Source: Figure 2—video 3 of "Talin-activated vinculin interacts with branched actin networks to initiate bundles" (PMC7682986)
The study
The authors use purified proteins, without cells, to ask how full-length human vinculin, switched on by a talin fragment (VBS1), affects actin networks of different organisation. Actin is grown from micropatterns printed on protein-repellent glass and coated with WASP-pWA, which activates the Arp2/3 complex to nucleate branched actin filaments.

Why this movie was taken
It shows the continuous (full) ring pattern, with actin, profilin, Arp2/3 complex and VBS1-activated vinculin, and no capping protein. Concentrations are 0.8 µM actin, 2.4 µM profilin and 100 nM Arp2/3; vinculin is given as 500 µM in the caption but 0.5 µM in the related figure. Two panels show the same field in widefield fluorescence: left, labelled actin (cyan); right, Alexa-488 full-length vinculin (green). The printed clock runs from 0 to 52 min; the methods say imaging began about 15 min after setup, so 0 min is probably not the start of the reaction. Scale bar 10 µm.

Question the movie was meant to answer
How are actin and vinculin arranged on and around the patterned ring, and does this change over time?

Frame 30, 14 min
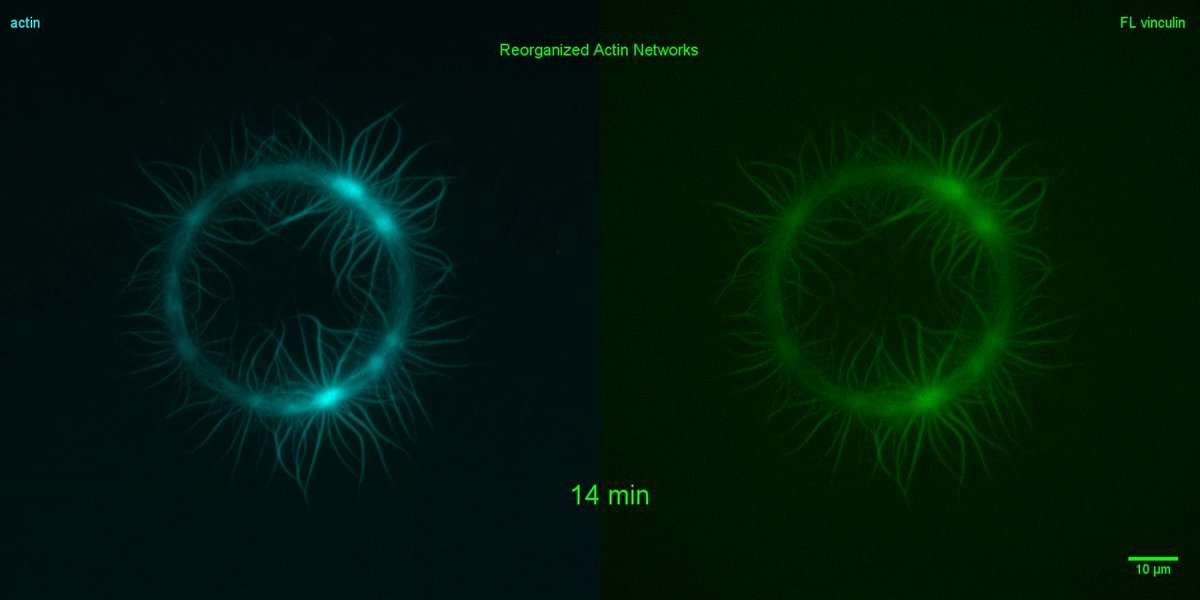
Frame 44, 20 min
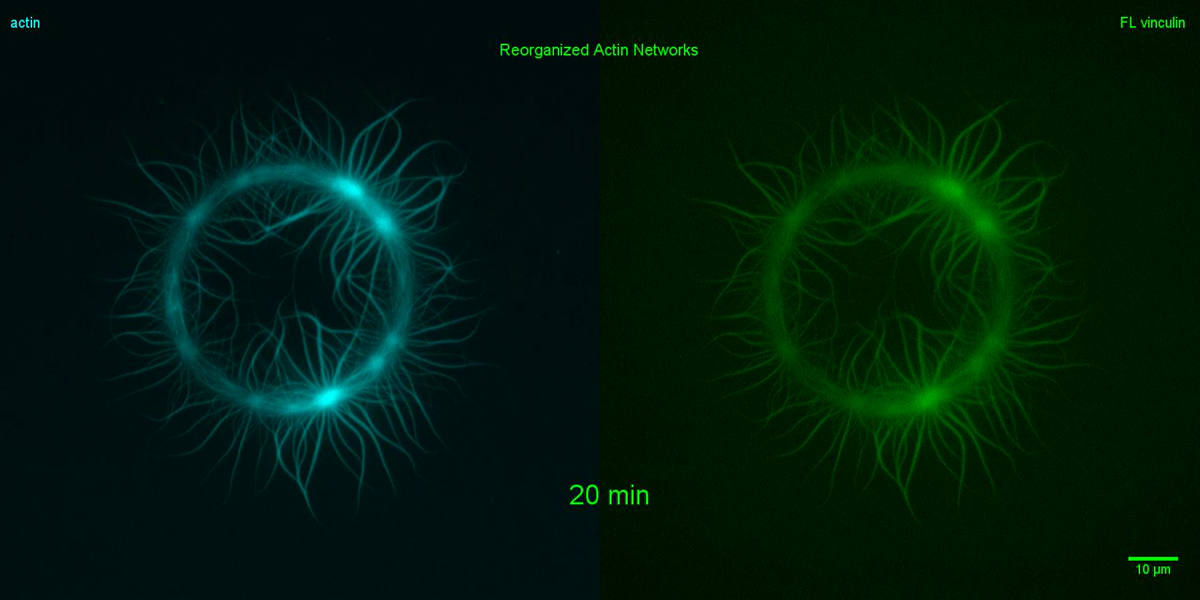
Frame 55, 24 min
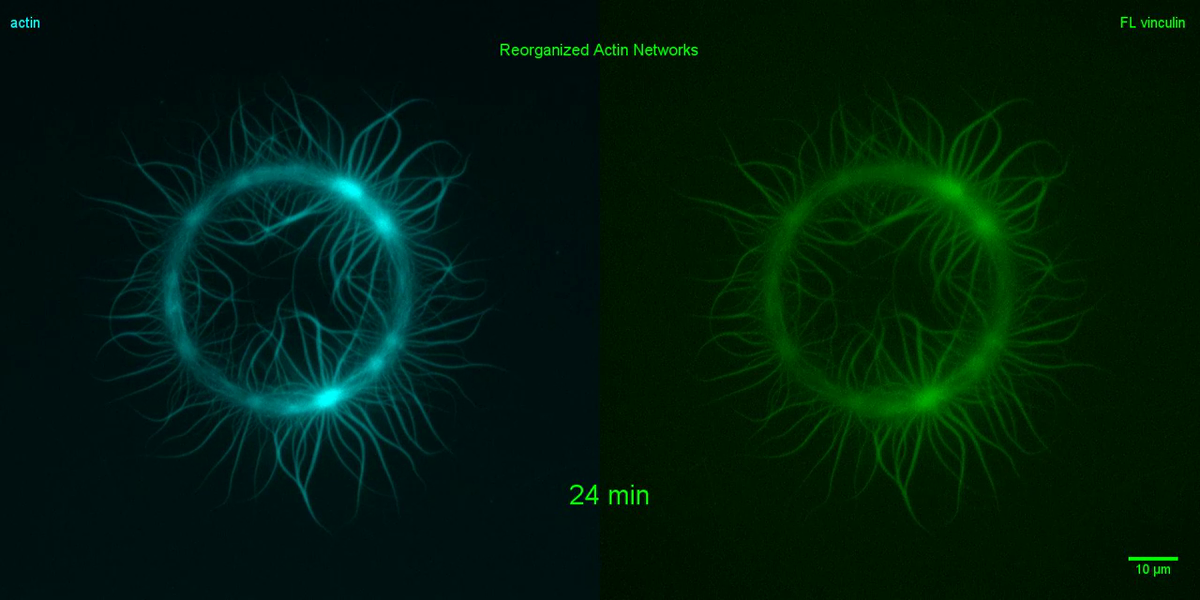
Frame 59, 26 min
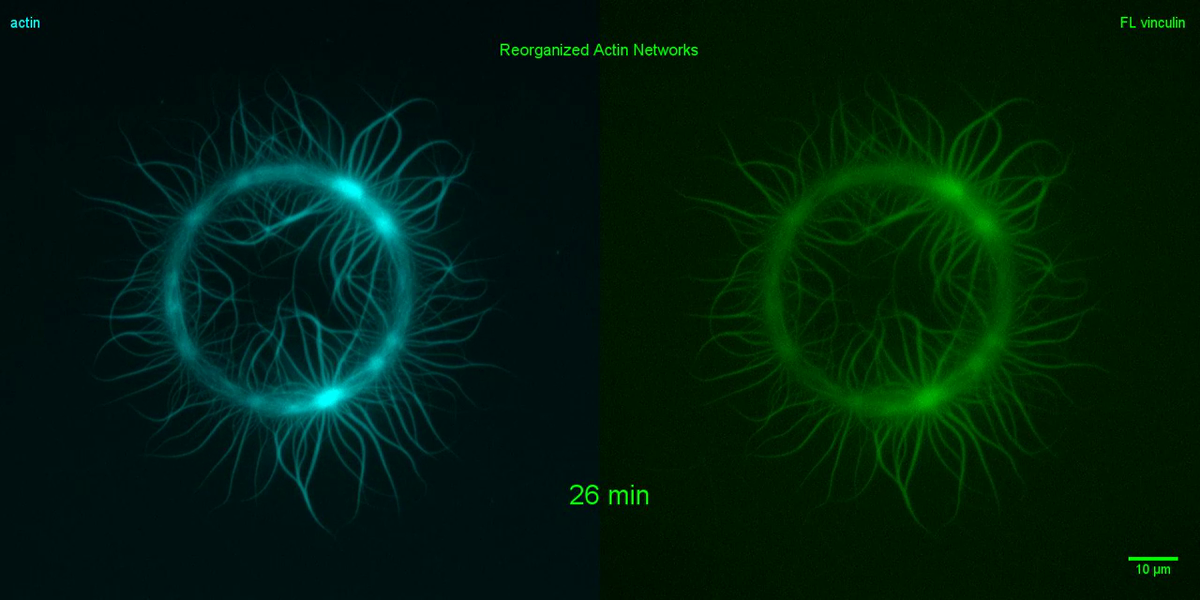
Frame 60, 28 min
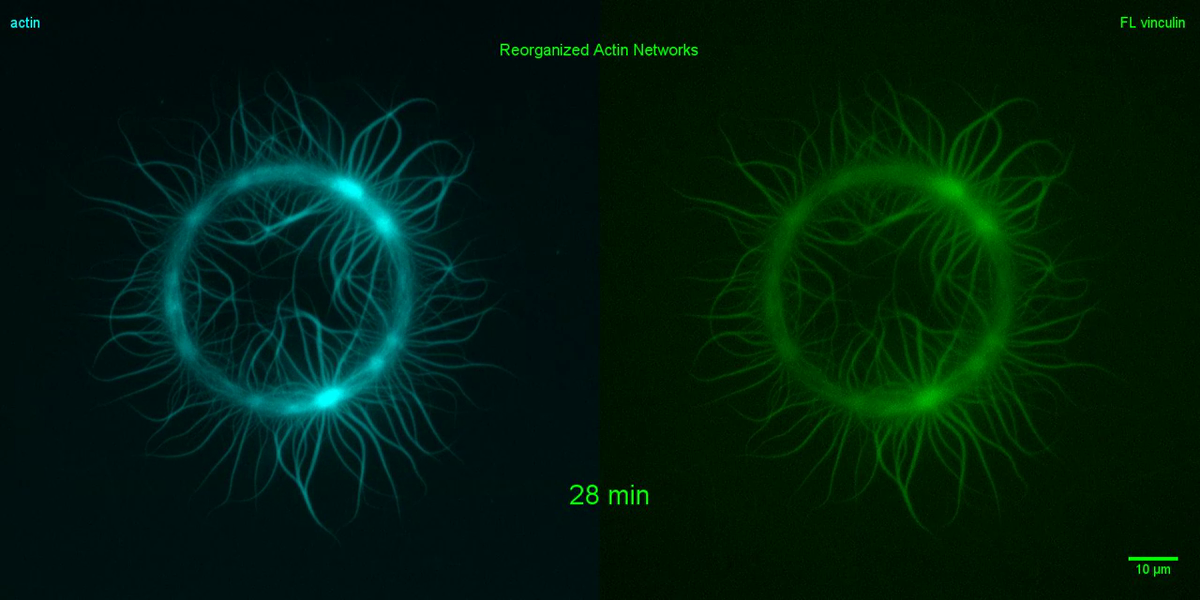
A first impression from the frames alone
A thick vinculin-decorated bundle holds a sharp hook for about 40 min, before and after other rays reach it. Frames: by about 12-14 min this ray has curled into a hook whose bend radius looks like only a few µm. The hook appears before the long ray from the brightest foci's side arrives (about 20-24 min). It then thickens but keeps nearly the same place and shape to 52 min. Known: a single filament has a persistence length near 10 µm and a tightly coupled bundle should be stiffer, so a relaxed free bundle should not stay this bent. Inference: filaments may have been bent while thin and then locked by vinculin crosslinks added as the bundle thickened, so that the bend was stored. The hook could instead be two rays joined at an angle, or a bundle pinned to the surface.

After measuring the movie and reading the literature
Long-lived actin hook sits at a bundle junction
A sharp hook in one vinculin-bound actin bundle lasts over 40 minutes, but a second bundle joins it at the bend from about 6 minutes and the traced bundles around it also stay still, so this hook is not evidence that crosslinks stored a bend in a free bundle.

The first reader saw a thick actin ray curl into a hook and stay hooked for about 40 min, and suggested that vinculin crosslinks had stored a bend in an otherwise free bundle. This concerns one hook in one ring. The hook is real: it is in both channels, has a bend radius of about 2 to 3.5 µm, is not saturated, and persists to the last of 27 distinct exposures.

The decisive experiments cannot be done on this movie: cutting the bundle, z-stacks, or a vinculin that bundles poorly. One test that could be done went against a simple answer. If tight bends needed a junction they should be rare elsewhere, yet 17 to 28 of 80 to 89 skeleton segments bend as tightly away from one.

What the first reader missed is a neighbour. A second ray, from the focus on the right, points at the same place in the first frame and meets the stem at the bend by 6 min, as the gap signal rises. From then on three arms keep nearly the same directions in 24 of 24 exposures, and a skeleton places a junction on the bend in 3 of 3 frames. The shared arm is dimmer than the stem early on but brighter in 96% of measuring settings at the end, as expected if it gains filaments from both. This fits zippering of two bundles. However, the stem tip leans slightly left at 2-4 min, before contact is resolved, so the junction may have stabilised a bend that it did not start.

Why does the hook last? Its surroundings are just as still. At two radii outside the ring, 85-100% of ridge peaks have a peak within 0.2 µm two minutes later, against 8-14% by chance. Two selected arcs with no junction at the apex also held their turn while brightening, and hardly moved even when dim. The medium contains 0.2% methylcellulose, which slows diffusion; surface contact or entanglement may add to it. These causes are inferred. With the bundle joined and apparently held, its shape does not show what its rest shape is.

The source paper already reports zippering above 60° and flexible, curved bundles. Its Figure 2-supplement 3 shows a ring with matching foci, but measures compaction along and across the ring, not bends in time. Bending on meeting is known from PMC4446331, arrest of growing bundles from PMC5187503. What is left is small: these shapes were kept for tens of minutes while the bundles brightened, for reasons untested.

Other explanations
1. The stem tip grew bent before contact and the second ray joined later. FOR: lean at 2-4 min; tight bends away from junctions are common. AGAINST: the second ray is only about 2 µm away and faint filaments may already touch. About 25% as the origin of the bend.
2. Bend stored in a free bundle by vinculin crosslinks. FOR: 2 of 2 selected arcs without a junction at the apex kept their turn while brightening (arc 1: 60 to 55° as intensity went 45 to 117; arc 2: 83 to 81°, 24 to 109). AGAINST: they hardly move even when dim (rms 0.04-0.06 µm), and this hook has a second bundle on it. About 10% as a main cause of persistence; not tested.
3. Surface pinning at the bend itself. FOR: immobility. AGAINST: bundles elsewhere are equally still. Not testable without z-stacks; about 15% as a local contributor.
4. Chance overlap in projection. AGAINST: one shared arm leaves the node, brighter than the stem late on, with no straight continuation of either ray seen. About 5%.
5. Repeated frames, drift, saturation: 27 distinct exposures, drift steps under 1 px, no clipping at the bend. Excluded.

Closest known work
Nearest: PMC7682986 (opened by keyword), the source paper: same proteins, zippering above 60° and curved vinculin bundles. Differs: TIRFM bundles, curvature not followed in time. Left as new: only that this hook and two arcs kept their shape for tens of minutes while brightening on a patterned ring.
PMC4446331 (opened by keyword): simulation and experiment; filaments grown from angled patterns bend on meeting and form parallel bundles near the bisector. Differs: steric contact or fascin, no vinculin.
PMC5187503 (opened by keyword): theory of growing actin bundles kinetically arrested by entanglement. Differs: rigid rods, so no bends.
PMC2443286 (opened by keyword): methylcellulose slows diffusion and bundles 9.5 µM F-actin from about 0.2%. Differs: no vinculin or pattern, more actin.
PMC9479110 (opened by keyword): fascin zippering; nothing returned on stored bends.

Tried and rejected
- 'Sharp bends occur only at junctions': tested and rejected.
- Additivity from one measuring position gave 0.87-1.01 late; over 81 settings the range is 0.60-1.28, so I no longer claim that the arm equals the sum.
- Linked-track immobility was window-limited; rechecked against random angles. At one early comparison (radius 170 px, 20 min) the 90th percentile was 0.94 µm, so not every peak is still or keeps a match.
- Stem ridge-tracing ran straight to y=328 and gave no bend timing.
- Arm directions before 6 min and tracks before a ray arrives are noise and unused.
- Free-arc minimum radius scatters 3.4-6.2 µm; total turn used instead.
- A loop in fig2-video2 that looked like one curled ray meets a ray from the next focus.

